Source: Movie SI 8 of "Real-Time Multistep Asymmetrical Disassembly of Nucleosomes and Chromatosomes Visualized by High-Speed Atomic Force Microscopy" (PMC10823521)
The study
The authors image single nucleosomes, with or without linker histone H1, on bare mica in buffer, following the histone core and the DNA at the same time. Nucleosomes are reconstituted in vitro from recombinant human histones on a 447 bp DNA: the 601 positioning sequence flanked by a 200 bp arm and a 100 bp arm.

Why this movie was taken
It is a control. The nucleosomes were treated with 1% formaldehyde for 1 h, which cross-links DNA to protein and DNA to DNA, to hinder DNA unwrapping. There is no fluorescent marker: colour shows height above the surface, on the bar at right (dark blue low, red to pink high; numbered 1 to 4, presumably nm). In these images the histone core is the tall particle and the DNA arms are the lower, thin strands. Single panel. The study imaged at 1 or 2 frames per second; the rate for this movie is not given, and no clock or scale bar is visible.

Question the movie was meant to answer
How do the histone core and the DNA arms of a cross-linked nucleosome behave during continuous scanning?

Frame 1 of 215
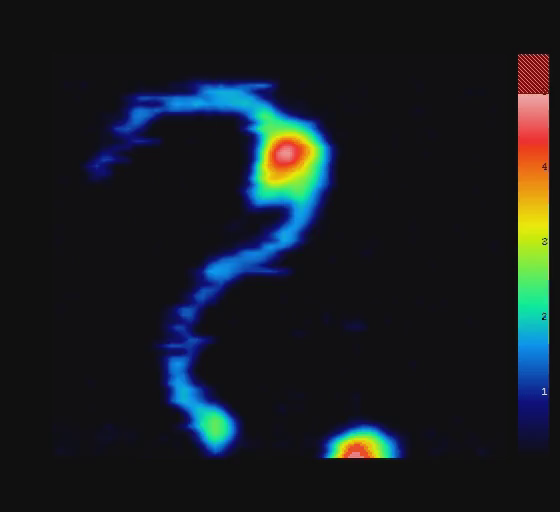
This is a single cross-linked nucleosome on mica. Normally about 147 bp of DNA wraps some 1.7 turns around an octamer of H2A, H2B, H3 and H4, held by many contacts between basic histone residues and the phosphate backbone. Those contacts break and re-form from the ends inward, so the DNA "breathes", which in cells gives other proteins access. Formaldehyde should tie DNA to histones and block that opening, so the control asks which motions remain: unwrapping, core sliding, or only swinging of the free arms.

At the start the octamer is still in place with DNA on it, a compact particle nearly 5 nm high, and two lower strands of duplex leave it from roughly opposite sides. The longer one is probably the 200 bp arm and the shorter, curved one the 100 bp arm, although the length difference looks smaller than twofold, so the extent of wrapping is uncertain. Parts of the arms are jagged between scan lines, most at the fading tip of the shorter one, so they probably move during the scan and are only loosely held by the mica. The longer arm ends in a knob about 2.5 nm high, possibly folded DNA or bound protein. A second tall particle, cut off by the image edge, may be another nucleosome.

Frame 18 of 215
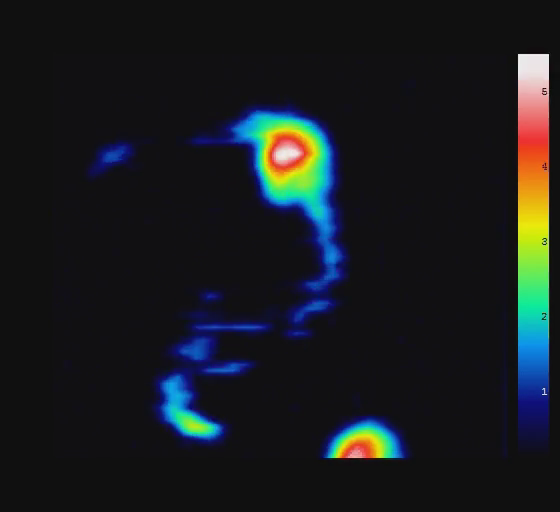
The octamer stays put while both DNA arms swing, as expected if cross-links hold the wrapped DNA and leave the linkers free. The core remains a compact particle at nearly the same spot, its peak varying around 5 nm with no lasting trend. The long arm bends at different places: for most of the interval its first stretch curves away beneath the core, then late on it swings over to run straight out before doubling back toward its tip. Its middle breaks into short dashes, probably because the duplex shifts between scan lines, on and off weak counterion bridges to mica.

The short arm is now visible mainly as a stub at the core and a faint tip near its old place. It was continuous shortly before, so this is mobility rather than DNA loss. With such gaps, arm length cannot rule out slight unwrapping.

The knob swings with the long arm's end and changes shape, so it is attached to that DNA; whether it is folded duplex or protein remains open.

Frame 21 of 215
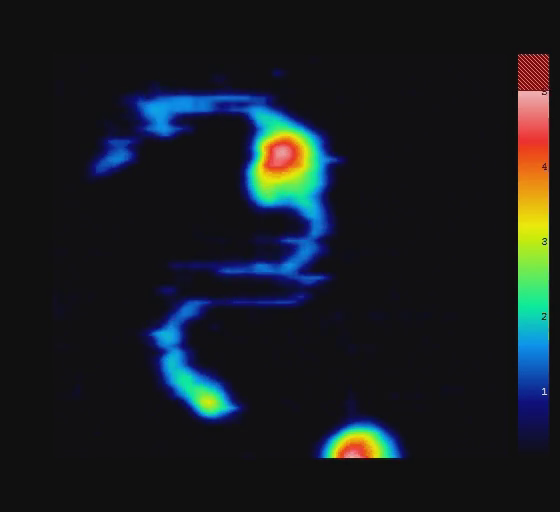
The free arms keep flipping between shapes while the cross-linked core holds its position, so the linker DNA is being rearranged by thermal motion, perhaps with pushes from the tip. The long arm extends within one frame, carrying its thick end past the image edge, then folds back by the next. Its square corners are probably the arm jumping between scan lines, because duplex DNA, with a persistence length near 50 nm, resists such sharp kinks.

The short arm's outer end stays near the same place while its middle first bows low beside the core, then lies along a higher arc. Its reappearance supports the earlier reading of mobility rather than loss: the DNA seems held at the core and near its tip, with the stretch between free to lift and resettle.

The octamer's peak remains about 5 nm, with no visible sliding or large-scale unwrapping. The long arm's knob appears as a thickened stretch, which slightly favours folded duplex over one compact protein.

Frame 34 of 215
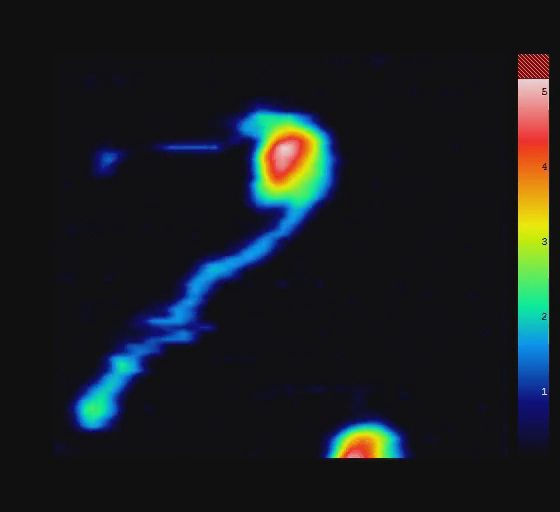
The long arm changes from a folded-back hook to a nearly straight strand, while the cross-linked core holds its place. For roughly the first half of the interval, the arm's thick end stays almost fixed and only its middle jumps, so the end was probably stuck to the mica and held the arm bent. The arm then lets go within a few frames: its middle fragments, its end swings past the image edge, and it returns as a more continuous strand running diagonally from the core. Straightening relieves bending energy in the stiff duplex, which probably favours this shape, though tip pushing could have triggered the release.

The arm's traced length is roughly the same before and after, so the change needs no DNA from the core, although gaps make this a coarse test. The octamer still peaks near 5 nm. The terminal knob survives as a lower swelling, its identity unresolved. The short arm again fades to a stub and a faint outer contact.

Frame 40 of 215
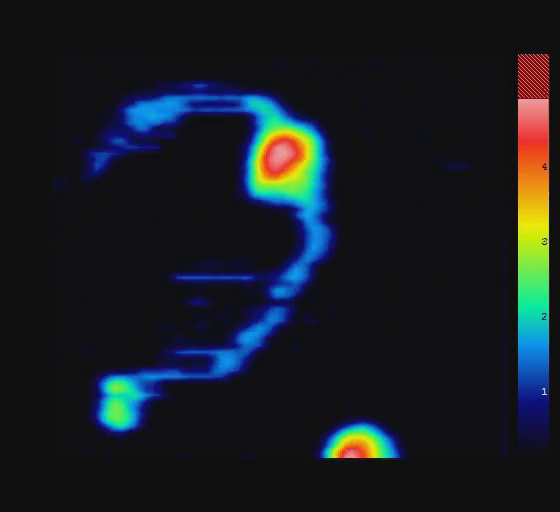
The long arm bows outward again while its end stays nearly fixed, so the straight shape was only one of several it can hold; this weakens my suggestion that relief of bending energy favoured it. First its outer end bends. Its middle then breaks into dashes over two frames and resettles as a broad curve on the side away from the short arm. A 200 bp duplex is only about 1.4 persistence lengths long, so thermal energy can probably bend it this much between two anchors, the core and the stuck end, though tip pushing may help.

The bowed arm traces slightly longer, but jumps between scan lines could explain that. The octamer stays in place at about 5 nm, giving no sign of unwrapping.

The terminal knob first spreads low, then gathers to nearly 3 nm, which fits duplex folding or a flexible protein. The short arm reappears, fades and returns along its arc, with its outer end in nearly the same place.

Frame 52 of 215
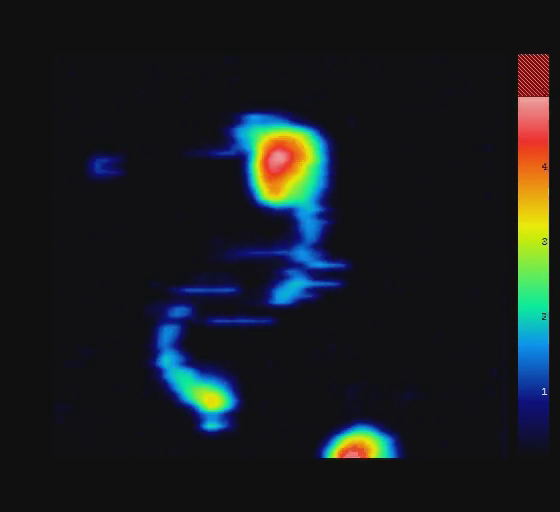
The long arm's end comes loose from the mica and roams, while the cross-linked core keeps its place, so the anchor I described earlier was only temporary. The terminal knob shifts inward, swings out past the image edge, returns, and finishes curled under the core in a hook. In one image the end jumps sideways between neighbouring scan lines, much faster than a frame. This fits brief counterion contacts breaking and re-forming, with thermal motion and probably tip pushes moving the arm between them.

The knob rises briefly to nearly 4 nm and ends a little above 3 nm, while the bare duplex measures about 1.5 nm. Two stacked duplexes would scarcely reach that peak, so my leaning toward simple folding weakens; bound protein, a tighter cross-linked fold or momentary lifting all remain possible.

The short arm fans out, resettles along its arc, then fades to a stub and faint tip again. The octamer stays near 5 nm, with no visible sliding or large-scale unwrapping.

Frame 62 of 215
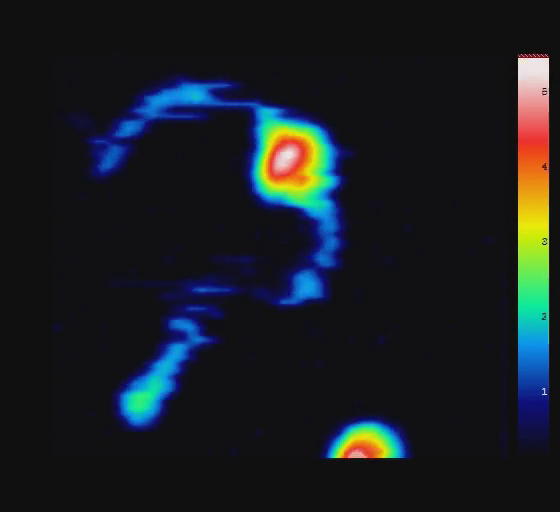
The core stays bound and in place while the long arm's end settles in its hooked shape, then flips. The terminal knob holds nearly the same spot for most of the interval, while the DNA between it and the core keeps breaking into dashes. By the last image the end has swung outward, away from beneath the core. A renewed mica contact probably held it until thermal motion or the tip broke it. The knob varies between about 2.3 and 3 nm after its earlier, taller peaks, so momentary lifting is a better explanation for those peaks and folded duplex remains possible.

The short arm returns along its arc, with changing gaps but a nearly fixed outer end, consistent with intermittent surface contact.

The core's peak sits near 4.9 nm at first, then fluctuates between about 5.0 and 5.4 nm from midway on, without a matching rise in the arms. A slight tilt or DNA shift is possible, as is a change in tip force; no large-scale unwrapping or sliding is visible.

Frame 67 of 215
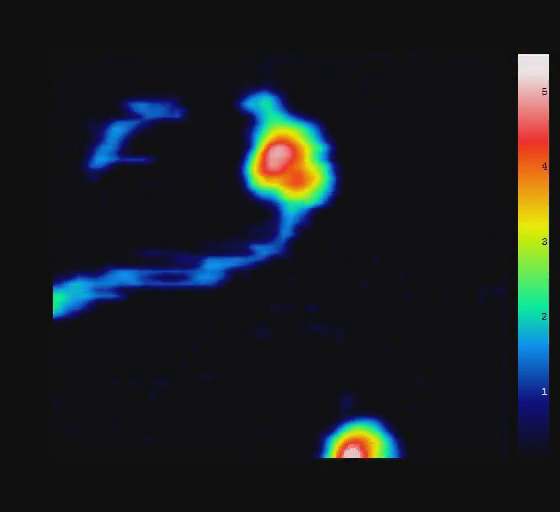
The cross-linked nucleosome's long arm lets go of its hooked position and swings its end outward, past the image edge, while the core stays put. Its middle first breaks into dashes as the end holds. Then one image shows both an extended arm and the terminal knob still at its old site. This is probably one end recorded twice because it jumped during the scan. The old site is empty afterward and the arm stays extended, so the knob moved with the DNA and was not left on the mica. The extended arm then shifts only modestly between bowed shapes, perhaps held by a new contact beyond the edge.

The core's peak eases back toward 5.1 nm, so its earlier rise was a fluctuation. A shoulder near 4.2 nm becomes clearer by the long arm's exit, perhaps from tilt or DNA lying against the octamer; unwrapping is not established. The short arm again loses its visible middle while its outer part stays near the same place, as in earlier cycles of loose contact.

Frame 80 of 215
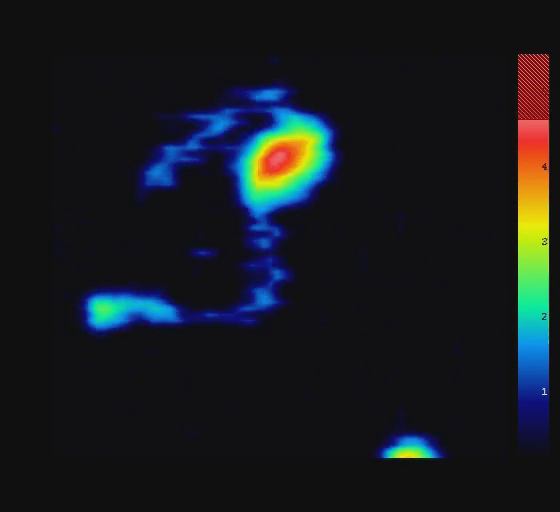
The cross-linked core is shoved across the mica toward its arm ends, in a sudden step that one image catches midway. In that image the core is torn along a single scan line: the half next to the long arm lies at its old place, while the half next to the short arm is displaced by well over half the core's width. The jump comes as the tip crosses the core and runs along the scan line, so a tip push is its likeliest cause. One image earlier the long arm's end spiked to about 5 nm near the image edge, probably from lifting or catching on the tip.

During and just after the jump, the neighbouring particle, the short arm's tip and the long arm's end all move the opposite way by a similar amount. This is field drift, and it carries the displaced core back to nearly its former image position, so a steady image position need not mean a fixed core.

Before the jump the long arm stays extended and the short arm is briefly a continuous arc. Afterward the long arm leaves from another side of the octamer and turns sharply toward its held end. The core's peak drops from about 5 nm to 4.6–4.8 nm and its outline elongates, so it probably also rotated or tilted. The long arm's trace has not clearly lengthened, giving no evidence of large-scale unwrapping, though the fragmented DNA cannot exclude small changes or sliding along it.

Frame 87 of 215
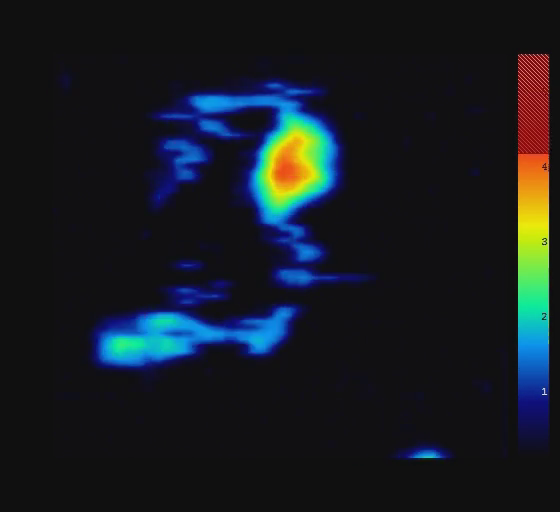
The core changes shape more than place: its smooth oval becomes a lopsided body with a cleft in one side, and its peak fluctuates between about 4.1 and 4.9 nm, ending near 4.2. Tilting or rolling of the disc-shaped octamer on the mica would explain this, as would wrapped DNA shifting against it. The tallest, pointed peak in one image looks like a brief tip catch. Loss of histones or partial unwrapping would also lower the core, but the long arm shows no clear gain in length, and the lower profile is too brief to decide.

The neighbouring particle and the long arm's end both drift the same way while the core lags, consistent with continued slow core movement over the surface. The arm stays bent, its middle breaking and reforming. In the last image its thick end splits into two low branches, perhaps a fold opening or one strand jumping mid-scan; this modestly favours folded duplex. The short arm, still joined to the core, ends in several partial courses, so it remains mobile.

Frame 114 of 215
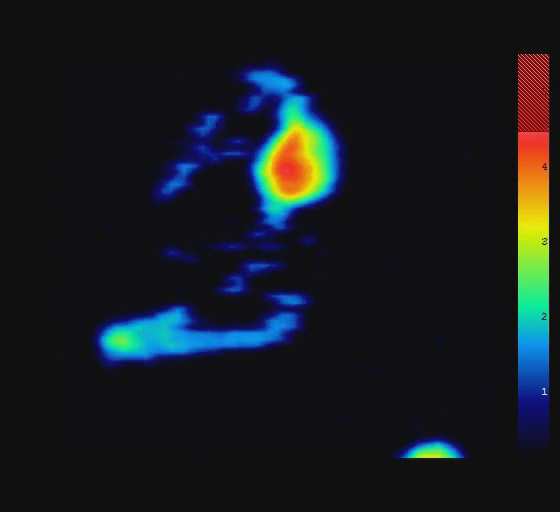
The cross-linked nucleosome settles into one arrangement: the core and both arm ends hold their places while the DNA between them keeps moving. The long arm first forms an almost continuous strand, leaving the core, bowing outward and turning sharply to its anchored end. Its middle then scatters into dashes on both sides of that course, partly re-forms and breaks again, so it probably flips between shapes faster than one scan. The short arm likewise fragments along its arc, and some dashes between the arms could belong to either.

The fork at the long arm's end reappears when its middle is broken and is absent when the strand is continuous. That favours a strand jumping mid-scan, and weakens my use of the fork as support for folded DNA.

The core does not recover its height: its peak stays mostly between 4.3 and 4.6 nm, about half a nanometre below its level before the sideways jump, and its outline remains lopsided. This lower profile has now lasted, which suits a stable tilt or shifted DNA, though partial histone loss or a change in tip force remains possible. I see no further clear core displacement or large-scale unwrapping.

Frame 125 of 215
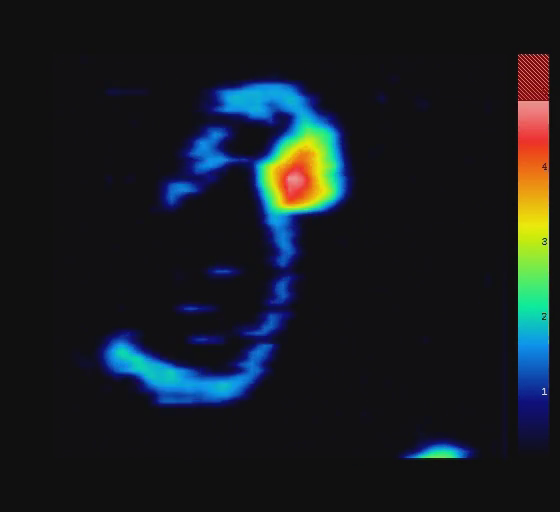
The long arm relaxes from a sharp turn into a broad arc, still strung between the cross-linked core and its mica-held end. Before that, the stretch near the core jumps between an outer course and one under the core, leaving a zigzag in one image and detached pieces in others. In the last image the corner is gone and the outer segment bows away from the core. A mid-arm contact at the corner probably released, letting the stiff duplex spread its bending. The arc traces about as long as the angular shape, so it needs no DNA from the core.

The thick end falls from about 2.5 to 2 nm and thins, which fits a loosening fold better than compact protein. The fork also appears once while the strand is nearly continuous, so I tied it too firmly to mid-scan jumping.

The octamer remains lopsided, its peak mostly 4.1–4.5 nm; a brief ridge near 5 nm at its edge is probably a tip catch. It reaches 4.9 nm in the last image alone, which is too brief to rule out histone loss. Core, arm ends and neighbour shift slightly together, which is drift rather than sliding.

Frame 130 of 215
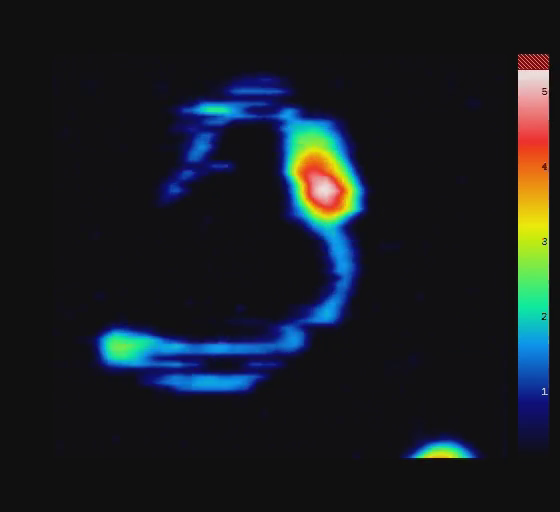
The cross-linked core moves across the mica again, this time away from the two arm ends, by about a third of its own width, undoing part of its earlier jump toward them. It stays near one place at first, then shifts mainly in a single step. The arm ends and the neighbouring particle barely move, so this is core movement rather than drift.

As the core moves it becomes elongated, and its peak rises from about 4.4 to above 5 nm, the level it had before that earlier jump. A released surface contact probably let it rotate or tilt, perhaps with a tip push; height that falls with one move and returns with the next suits a change of tilt better than histone loss. A low shoulder of about 2.5 nm toward the short arm may be exposed wrapped DNA, but does not establish unwrapping.

The long arm bows outward to follow the core, without a clear gain in traced length. Its last course appears partly doubled, probably because it jumped mid-scan, while its terminal knob recovers to about 2.6 nm. The short arm fragments, its tip still held, so sliding along the DNA cannot be excluded.

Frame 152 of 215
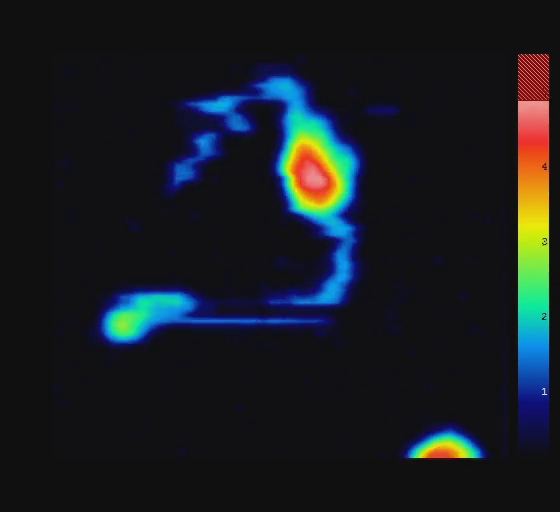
The long arm switches back and forth between two shapes while the cross-linked core largely keeps its new site, so the linker DNA remains mobile between two temporary holds. In one shape the DNA bows outward from the core and turns toward its held end. In the other its middle cuts inward while the outer stretch loops beneath the terminal knob and hooks up into it. Each shape appears more than once with similar traced length, suggesting that bending is redistributed without drawing DNA from the core.

The knob itself barely moves, but lengthens along the DNA's direction in the hooks, as a folded or flexible end would. It appears split once beside a nearly continuous arm, probably a mid-scan jump. In the last image the thickened DNA meets it from the other side, with the middle broken again.

The core's peak settles back to 4.5–4.8 nm, then climbs late in the interval to about 4.9 nm, with one image near 5.4 nm. A slow change of tilt or of the wrapped DNA's lie would fit, and the gain in height again speaks against histone loss. Its low shoulder persists and tapers into the short arm, consistent with exiting DNA but not proof of unwrapping. The short arm's tip stays held.

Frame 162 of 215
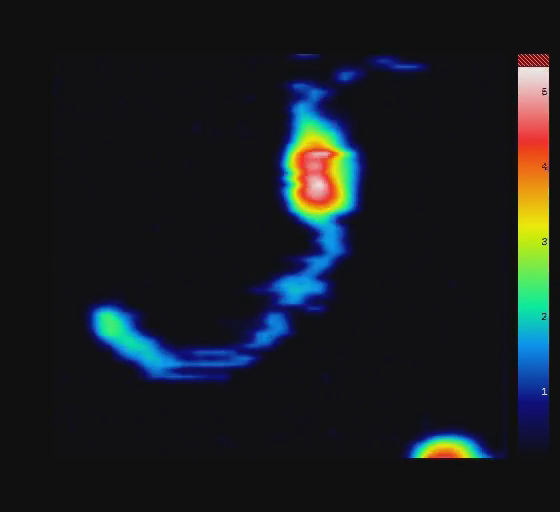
The short arm loses its long-lasting mica contact and swings to point straight out from the core, while the long arm settles into a broad arc. Until late in the interval the short arm's tip sits at its usual place with dashes leading to it. One image then shows both states, pieces still at the old tip site and a strand already running straight out from the core's tapered shoulder to the image edge, so the arm probably let go during that scan. In the last image the old site is empty. A stiff 100 bp linker pivoting at its exit from the octamer would do this once its counterion bridges broke, by thermal motion or a tip push.

The long arm's terminal knob stays held, while its strand passes through straight and looped courses, so my two-shape description was too simple. The knob lengthens and lowers to about 2.3 nm, again consistent with flexible or folded DNA.

The core keeps its site with its peak near 5.0 nm, reaching about 5.3 nm in the last image, where it looks divided. Slight rocking as the short arm let go is possible, though the sharp ridge suggests a tip catch. No large-scale unwrapping is evident.

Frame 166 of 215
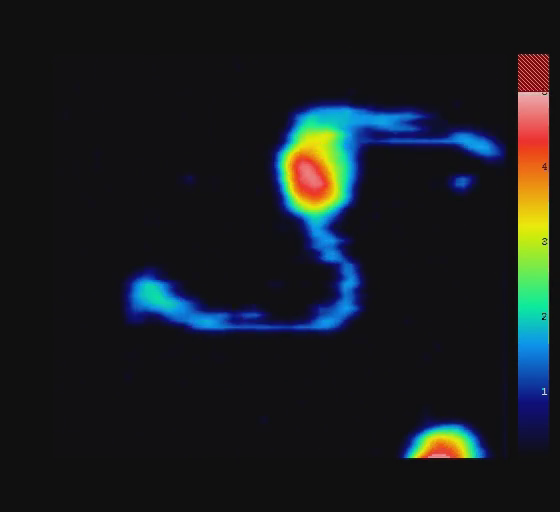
Both linker arms move to new sites within a few images while the cross-linked core stays put, so the hold on the mica gives way at both ends. The short arm first runs straight out past the image edge, then swings sideways and settles bent beside the core, its outer part visible again. The core's low shoulder now continues directly into this arm, which supports reading the shoulder as exiting DNA. The short arm traces well over half the long arm's length at most, but its doubled, broken course makes that a poor test for unwrapping.

The long arm's knob appears at two sites in one image, then only at inward sites, so this fork is probably a mid-scan jump. The released slack bows the middle outward, away from the knob. A sharp spike on the core in the same image looks like a tip catch. If scan lines advance from the long arm toward the short arm, as earlier images caught mid-change suggest, the knob had already jumped before the tip reached the core; the spike could then have helped free the short arm but not the knob.

The core's peak returns to about 5 nm as one summit, so its divided appearance was temporary.

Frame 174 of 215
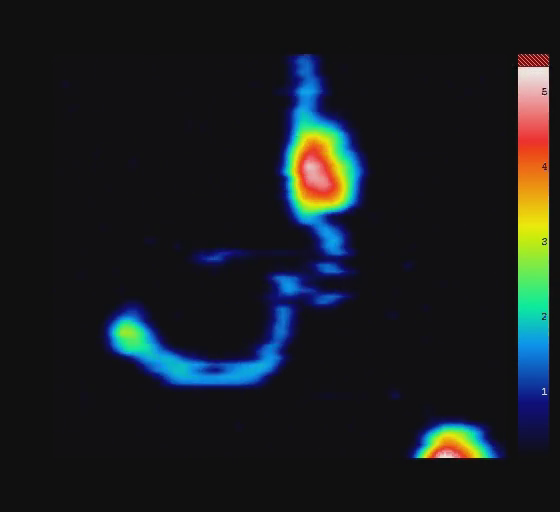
The short arm swings back to point straight out past the image edge, while the long arm's end takes a new hold on the mica, farther from the core. The short arm goes first: its bent outer part fades, and over several images only scattered pieces appear beyond the core before a nearly continuous strand forms. The core's shoulder turns with it and tapers into this strand, strengthening the view that the shoulder is exiting DNA rather than displaced histone.

The long arm's end first wavers around its inward site, then releases in about one image, spreading low and wide before gathering into a knob of about 2.8 nm. The outer stretch looks roughly twice as wide just after release, probably because the duplex shifted between scan lines, though a fold could look similar. It then curves into a deeper hook, and its middle breaks up again. Its traced length is similar, so no large-scale unwrapping is evident.

The octamer stays near 5.0–5.1 nm, and its slight shift matches the neighbouring particle's, indicating drift rather than sliding.

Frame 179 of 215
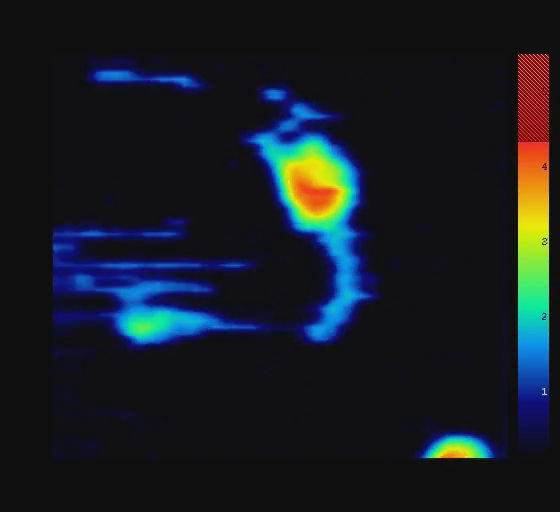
The long arm repeatedly redistributes its bend between the core and its held terminal knob, then its end appears to loosen as the short arm swings away. The long arm's middle first joins into a smooth arc, then shifts outward until the strand turns sharply below the core, probably through brief mica contacts. Its traced length shows no clear gain, so this needs no DNA from the core. In the last image streaks spread from around the knob to the image edge, as if the arm's end moves between scan lines or is dragged by the tip.

The short arm stays straight until that image, then scatters toward the same side as the long arm's end. The core's shoulder turns with it, again fitting exiting DNA. These pieces are too broken to test unwrapping.

The octamer keeps its site, with a sharp tip-catch spike, then falls from about 4.8 to 4.3 nm. The simultaneous streaking makes tilt or altered tip force likelier than histone loss.

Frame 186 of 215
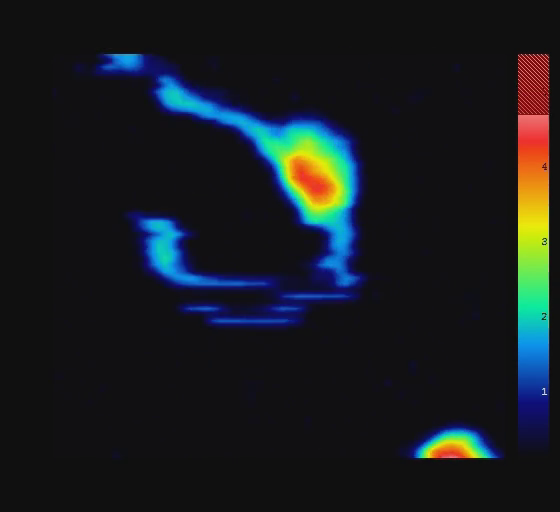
The cross-linked nucleosome swings both linkers to new sites while its core stays near one place. The short arm first points straight out again, then rotates toward the long arm's side and becomes a nearly continuous strand, breaking up once before re-forming. The core's shoulder turns with it, again fitting exiting DNA.

The long arm's end holds at first, so the earlier streaks were a brief disturbance rather than its release. It then lets go and curls back toward the core into a U, and its middle ends up scattered in dashes. Its thick end lengthens along the strand and falls to about 2 nm, favouring loosening folded or flexible DNA over compact protein.

The short arm traces about 0.6 of the long arm's length and reaches the image edge. That is somewhat more than 100 and 200 bp arms should give, but DNA folded into the long arm's thick end could explain it as well as slight unwrapping could. The octamer recovers only from 4.3 to about 4.5–4.6 nm, short of the 5 nm it held before the streaked image, so part of that drop has lasted. A new tilt or altered tip force would explain it, and slight opening or histone loss is not excluded.

